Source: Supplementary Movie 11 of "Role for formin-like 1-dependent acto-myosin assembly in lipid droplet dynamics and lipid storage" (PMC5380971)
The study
The authors work mainly in U2OS cells, a human osteosarcoma line, and ask whether actin and actin-binding proteins found in the lipid droplet proteome play a part in how droplets behave and store fat. Lipid droplets are the organelles that store triacylglycerol. FMNL1 (formin-like 1) is an actin regulator that can stimulate actin polymerisation and bundle filaments.

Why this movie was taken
It is one of several live recordings following FMNL1 and droplets together. Cells were transfected with GFP-FMNL1 (green) and given 200 µM oleic acid overnight to load them with fat; droplets were stained with LipidTOX deep red (red). No depletion or inhibitor is mentioned. Live Airyscan superresolution microscopy, one image every 925 ms; the printed clock runs from 0 to 13 s. Scale bar 0.5 µm. Two panels show the same small area: left, grey, apparently the droplet channel alone; right, the green and red merge. Arrowheads (left) and arrows (right) were added by the authors.

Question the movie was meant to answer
How do neighbouring lipid droplets move relative to one another over time, and where is GFP-FMNL1 with respect to them?

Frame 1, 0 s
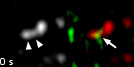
These U2OS cells have spent a night with oleic acid, which they esterify into triacylglycerol and store in lipid droplets: a neutral-fat core, marked here by LipidTOX, inside a phospholipid monolayer coated with proteins. Droplets can touch, cluster, exchange lipid, fuse or separate, and the cytoskeleton can move them. FMNL1 can promote actin polymerisation and bundle filaments, so FMNL1 at a droplet contact could help build actin that pulls, pushes or holds the droplets. The recording asks whether neighbours change position over seconds, and where GFP-FMNL1 sits as they do.

At the start, the marked droplets form a connected group: a bright rounded body is joined to a dimmer, elongated one, whose weaker arm next to the junction might be a third small droplet or a lipid bridge. At this scale, blur cannot distinguish tightly apposed monolayers from a shared fat core, so it is unclear whether these are touching droplets or one constricted droplet. GFP-FMNL1 overlaps the dimmer body and the arm up to the junction, and extends away from the droplets as a short strand, possibly along an actin filament or bundle, though actin is not labelled. Other FMNL1 patches lie away from fat, so its location is not exclusive to droplets. A single frame shows neither motion nor force.

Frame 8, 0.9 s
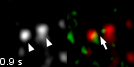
The droplet group has come apart within one sampling interval: a dark gap now separates a compact, rounded droplet from its neighbour. The centres of the two main bodies move apart by only about a tenth, so the gap opened mainly because the dim arm between them left. It may have retracted into the rounded droplet, whose LipidTOX signal is brighter, as surface tension would favour if the fat were continuous. Or it was a third small droplet that let go and swung beside the other neighbour, which now has a dim lobe. A shift in focus could also contribute to both the brightness changes and the gap, so fission is not established.

GFP-FMNL1 now lies on both sides of the gap, as a wedge on the rounded droplet and a small spot on its neighbour's facing edge. That placement would suit actin acting at the contact, perhaps pushing or pulling, but neither actin nor force is shown. The earlier strand is reduced to a short tail on the wedge, suggesting fast rearrangement or movement out of focus.

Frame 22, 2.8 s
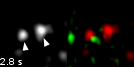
The two bodies stay apart, so the separation holds for about two seconds rather than being a one-frame flicker. They first draw slightly together and then return, so the distance between their centres ends almost where it began; both shift the same way as a small droplet nearby, so much of that movement is probably shared cytoplasmic flow or drift rather than one droplet moving away from the other. The neighbour keeps changing shape: its lower lobe narrows and a new dim arm appears on the side away from the gap. Surface tension should round an isolated fat droplet this small almost at once, so the irregular outline more likely reflects several small droplets jostling together, or a droplet under external tension. The rounded droplet dims slightly while its neighbour brightens, which weakens my earlier use of brightness as a hint that fat had retracted; focus may explain both.

GFP-FMNL1 briefly forms a broken chain of patches across the gap, then gathers into a curved patch at the rounded droplet's facing edge, while the neighbour's spot fades. FMNL1 could be building actin there that spaces or tethers the droplets, but it might simply mark a nearby filament.

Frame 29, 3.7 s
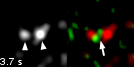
The two droplets have reversed course and moved back toward each other, closing about a sixth of the distance between their centres in under a second. Because each shifts toward the other, whole-field drift cannot explain it. A thin, much darker line still divides their LipidTOX-marked cores, so they are closely apposed but not visibly fused. The neighbour also stretches, with a longer arm away from the gap and a lower lobe on the other side, which again suits small droplets clustered together or a droplet under pull.

GFP-FMNL1 now bridges the narrowed gap: the patch on the rounded droplet persists and joins a second one against the neighbour's facing edge. If FMNL1 is building or bundling actin there, this fits a tether or pull better than the spacer I suggested. But bridge and approach appear in the same frame, so which came first is unknown, and random motion could simply have brought two FMNL1-bearing surfaces together.

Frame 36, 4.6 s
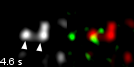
The two droplet bodies have moved apart again, undoing about half of the last approach, yet a dim LipidTOX-marked bridge now joins them. Blur between the two cores is an unlikely cause, because a darker line divided them when they were closer. The bridge may be the neighbour's lower lobe, a small third droplet, swung into the gap, or a thin neck of shared fat; fat brought into focus could also contribute. The bodies have not rounded into one, so coalescence is not shown. The neighbour's arm has swung more upright and brightened into a second lobe almost matching the first, which favours a cluster of droplets over one stretched droplet.

GFP-FMNL1 no longer spans the gap: a wedge stays on the rounded droplet, and a separate spot sits beside the new bridge. This weakens my suggestion of a steady FMNL1 tether. The bodies part as the FMNL1 bridge breaks, so actin built there could equally have pushed them apart, or a brief hold could have failed. Contacts with actin repeatedly made and lost, or random jostling, also fit.

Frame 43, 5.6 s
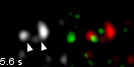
The connection between the droplets has broken down again, and the bridge now looks like a small, dim third droplet: its LipidTOX signal gathers into a rounded body beside the neighbour's lower end, almost separated from the rounded droplet. This favours a mobile third droplet over a continuous fat neck, although a neck that pinched could leave a similar satellite. The two main bodies move about a sixth farther apart.

The neighbour's two lobes have merged into one teardrop leaning toward the gap. They may have fused, but a fused droplet this small should quickly become round, so two droplets overlapping as the cluster turns is at least as likely.

GFP-FMNL1 compacts into a rounder patch on the rounded droplet's gap-facing side, while the separate spot hardly moves and the neighbour's upper part leans toward it. FMNL1 there may mark a fixed actin site that droplets meet and leave, but the droplets separate while both patches persist, so FMNL1 beside the gap does not by itself hold them together.

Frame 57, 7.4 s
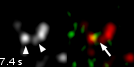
The small third droplet seems to shuttle between its two larger neighbours. It first merges into the rounded droplet's outline, drawing that outline to a point toward the neighbour as the two bodies close by about an eighth. It then reappears against the neighbour's lower end, and the three form a nearly continuous chain while the bodies hold that shorter distance or close slightly more. Switching partners within two seconds suits weak, reversible contacts, though a brief fat neck remains possible. The neighbour's teardrop swings to lean away from the gap and stays elongated, which argues against fusion and for overlapping droplets turning together. A further dim droplet comes up against the far side of the rounded droplet, by arriving or coming into focus. Opposite brightness changes in the two bodies could suggest lipid transfer, but focus is likelier at this speed.

GFP-FMNL1 spreads into an arc along the rounded droplet's facing side, then gathers into a patch reaching into the gap. The separate spot shrinks and disappears, so my fixed-site idea now looks weak. Persistent FMNL1 on the rounded droplet could organise actin that steers contacts, but might simply ride with it.

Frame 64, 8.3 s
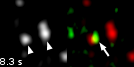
The chain of droplets comes apart: a clear dark gap reopens, and the two main bodies move about a fifth farther apart. The small third droplet leaves the gap, and the dim tail now under the neighbour's lower end suggests it stayed with that partner, though it may simply have left focus. The neighbour turns as a unit, its upper lobe swinging toward the gap and its lower lobe away, so much of the separation comes from this rotation rather than from the rounded droplet, which barely moves. The two lobes remain distinguishable, again favouring attached droplets over a fused one.

GFP-FMNL1 nearly doubles on the rounded droplet and gathers into a bright, compact oval on its facing side, while that droplet's LipidTOX signal hardly changes; a small spot lies at the neighbour's lower tip, without any visible bridge. FMNL1 is therefore concentrating here just as contact is lost, by recruitment or by moving into focus. It may build actin that pushes neighbours away or prepares the next contact, but unlabelled actin and thermal jostling leave this open.

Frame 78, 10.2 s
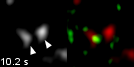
The droplets approach again while the formerly rounded one loses its shape. Their centres close by about a sixth, narrowing the gap without a visible bridge. The neighbour's dim tail first lengthens, then disappears as its body shortens and swings to lean the other way, as if an attached small droplet moved behind it or out of focus.

The formerly rounded droplet stays compact at first, then within a second becomes a dim, bent body with two arms trailing away from its neighbour. It could be stretched by external pull or joined by small droplets. But other droplets also dim or smear, so movement during the scan or a focus change may exaggerate the bend.

GFP-FMNL1 lengthens along the facing side, then rounds up at the bend, reaching into the gap. A second FMNL1 spot, nearly stationary beside the droplet, now meets the tip of one arm. Actin at these two sites might pull the droplet into this shape, but chance overlap remains possible. The approach without an FMNL1 bridge further weakens the idea that bridging is needed to bring droplets together.

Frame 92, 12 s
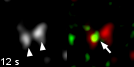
The droplets meet again without visibly fusing. A dim LipidTOX link appears as their centres close by about a tenth; it persists as they draw slightly closer, mostly because the neighbour shifts in while the other droplet moves less. Two peaks remain on either side of a narrow waist, suggesting apposed droplets, though blur or a brief fat neck remains possible.

The bent droplet resolves into a compact oval with a dim arm, so I now favour an attached small droplet over a body bent by pulling. The neighbour's small partner reappears at its lower end, then blends into its outline, suggesting it had been hidden or out of focus.

GFP-FMNL1 first spreads as a wedge whose broad side already faces the new link, then brightens into an oval with a prong at the contact. Another spot still overlaps the arm's tip, though overlap alone does not show that it anchors the arm. FMNL1-built actin could stabilise this contact, but FMNL1 and the fat link are present together from the first image of contact, so the movie cannot say which leads.

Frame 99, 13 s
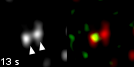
The droplets press closer together without coalescing: their centres close by about a sixth, mostly because the neighbour moves in. LipidTOX now joins them broadly, but two separate peaks and a waist remain. If their fat cores had opened widely into each other, surface tension should have rounded such small droplets into one within this interval, so close apposition is likelier, although a narrow fat neck remains possible. The neighbour also turns upright, with dim extensions above and below its core, as expected if small attached droplets rotate with it.

The other droplet's arm nearly vanishes while its body brightens, by merging, passing behind or a focus change. The FMNL1 spot at the arm's tip stays behind without fat, which argues against its being anchored to that arm.

GFP-FMNL1 loses its prong and compacts on the same droplet, with only a faint extension into the contact. Across the movie, FMNL1 persists beside contacts that form and break within seconds. It could organise actin that steers these encounters, but neither actin nor force is shown.

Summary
Oleic-acid-fed U2OS cells store triacylglycerol in droplets whose monolayer surfaces let them touch and separate without necessarily fusing. FMNL1 can build and bundle actin, so it could help move or hold them. Here, two main droplet bodies with smaller partners repeatedly meet and part within seconds. They start connected (0 s), separate by 0.9 s and approach by 3.7 s, when GFP-FMNL1 spans a narrow gap. A dim LipidTOX link appears at 4.6 s as the bodies move apart; by 5.6 s it looks like a small third droplet, and the main bodies are far apart. They close up and form a chain by 7.4 s, separate at 8.3 s, approach by 10.2 s, and are joined by a dim link again from about 11 s. At 13 s their centres are closest, a little under 60% of the widest distance, but two peaks and a waist argue against full coalescence. GFP-FMNL1 stays on one droplet, mostly on the side facing its neighbour, changing from wedge to arc to oval and varying several-fold in brightness, while bridges to the neighbour are brief. Actin-driven movement is plausible, but random jostling remains possible.

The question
The movie answers this partly. It clearly shows that the neighbours move in both directions, turn, and make reversible close contacts: connected at 0 s, separated at 0.9 s, nearer at 3.7 s, apart at 5.6 and 8.3 s, and closest at 13 s. GFP-FMNL1 repeatedly lies at or beside their interface, bridging it at 3.7 s and remaining on one droplet at 5.6, 10.2 and 13 s. It also occurs away from fat. The droplets part just after the bridge at 3.7 s, and FMNL1 nearly doubles on one droplet as the chain parts at 8.3 s. Both would fit FMNL1 helping droplets dissociate, as companion recordings from this study show FMNL1, and in one of them labelled actin too, near junctions that then part. But the amount of FMNL1 on that droplet does not follow the distance between the two, and FMNL1 persists through approach as well as separation, so its presence alone does not predict movement. Without labelled actin, depletion or inhibition here, causation is untested, and blur cannot exclude a narrow fat neck.

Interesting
FMNL1 stays on one droplet, usually facing the neighbour. This could be a polarised actin-assembly site, or one FMNL1-bearing structure attached to that droplet. I am fairly sure of the asymmetry and unsure of its meaning. Imaging labelled actin in 3D, photobleaching FMNL1, and comparing FMNL1 depletion with rescue by an actin-assembly mutant would test this.

A small third droplet seems to switch partners between 4.6 and 8.3 s. It could mean weak tethering, or fat passing through short-lived necks. I am moderately sure of a third droplet, less so of the switching. Fast volumetric imaging with a monolayer marker, plus photobleaching or photoactivating a fluorescent lipid in one droplet, would separate these.

The bodies often look non-round, notably at 3.7, 5.6 and 10.2 s. Overlapping droplets are likelier than stretching, though external pull is possible; my confidence is moderate. Faster 3D imaging would resolve clusters, and acute actin disruption would test whether the elongation needs actin.

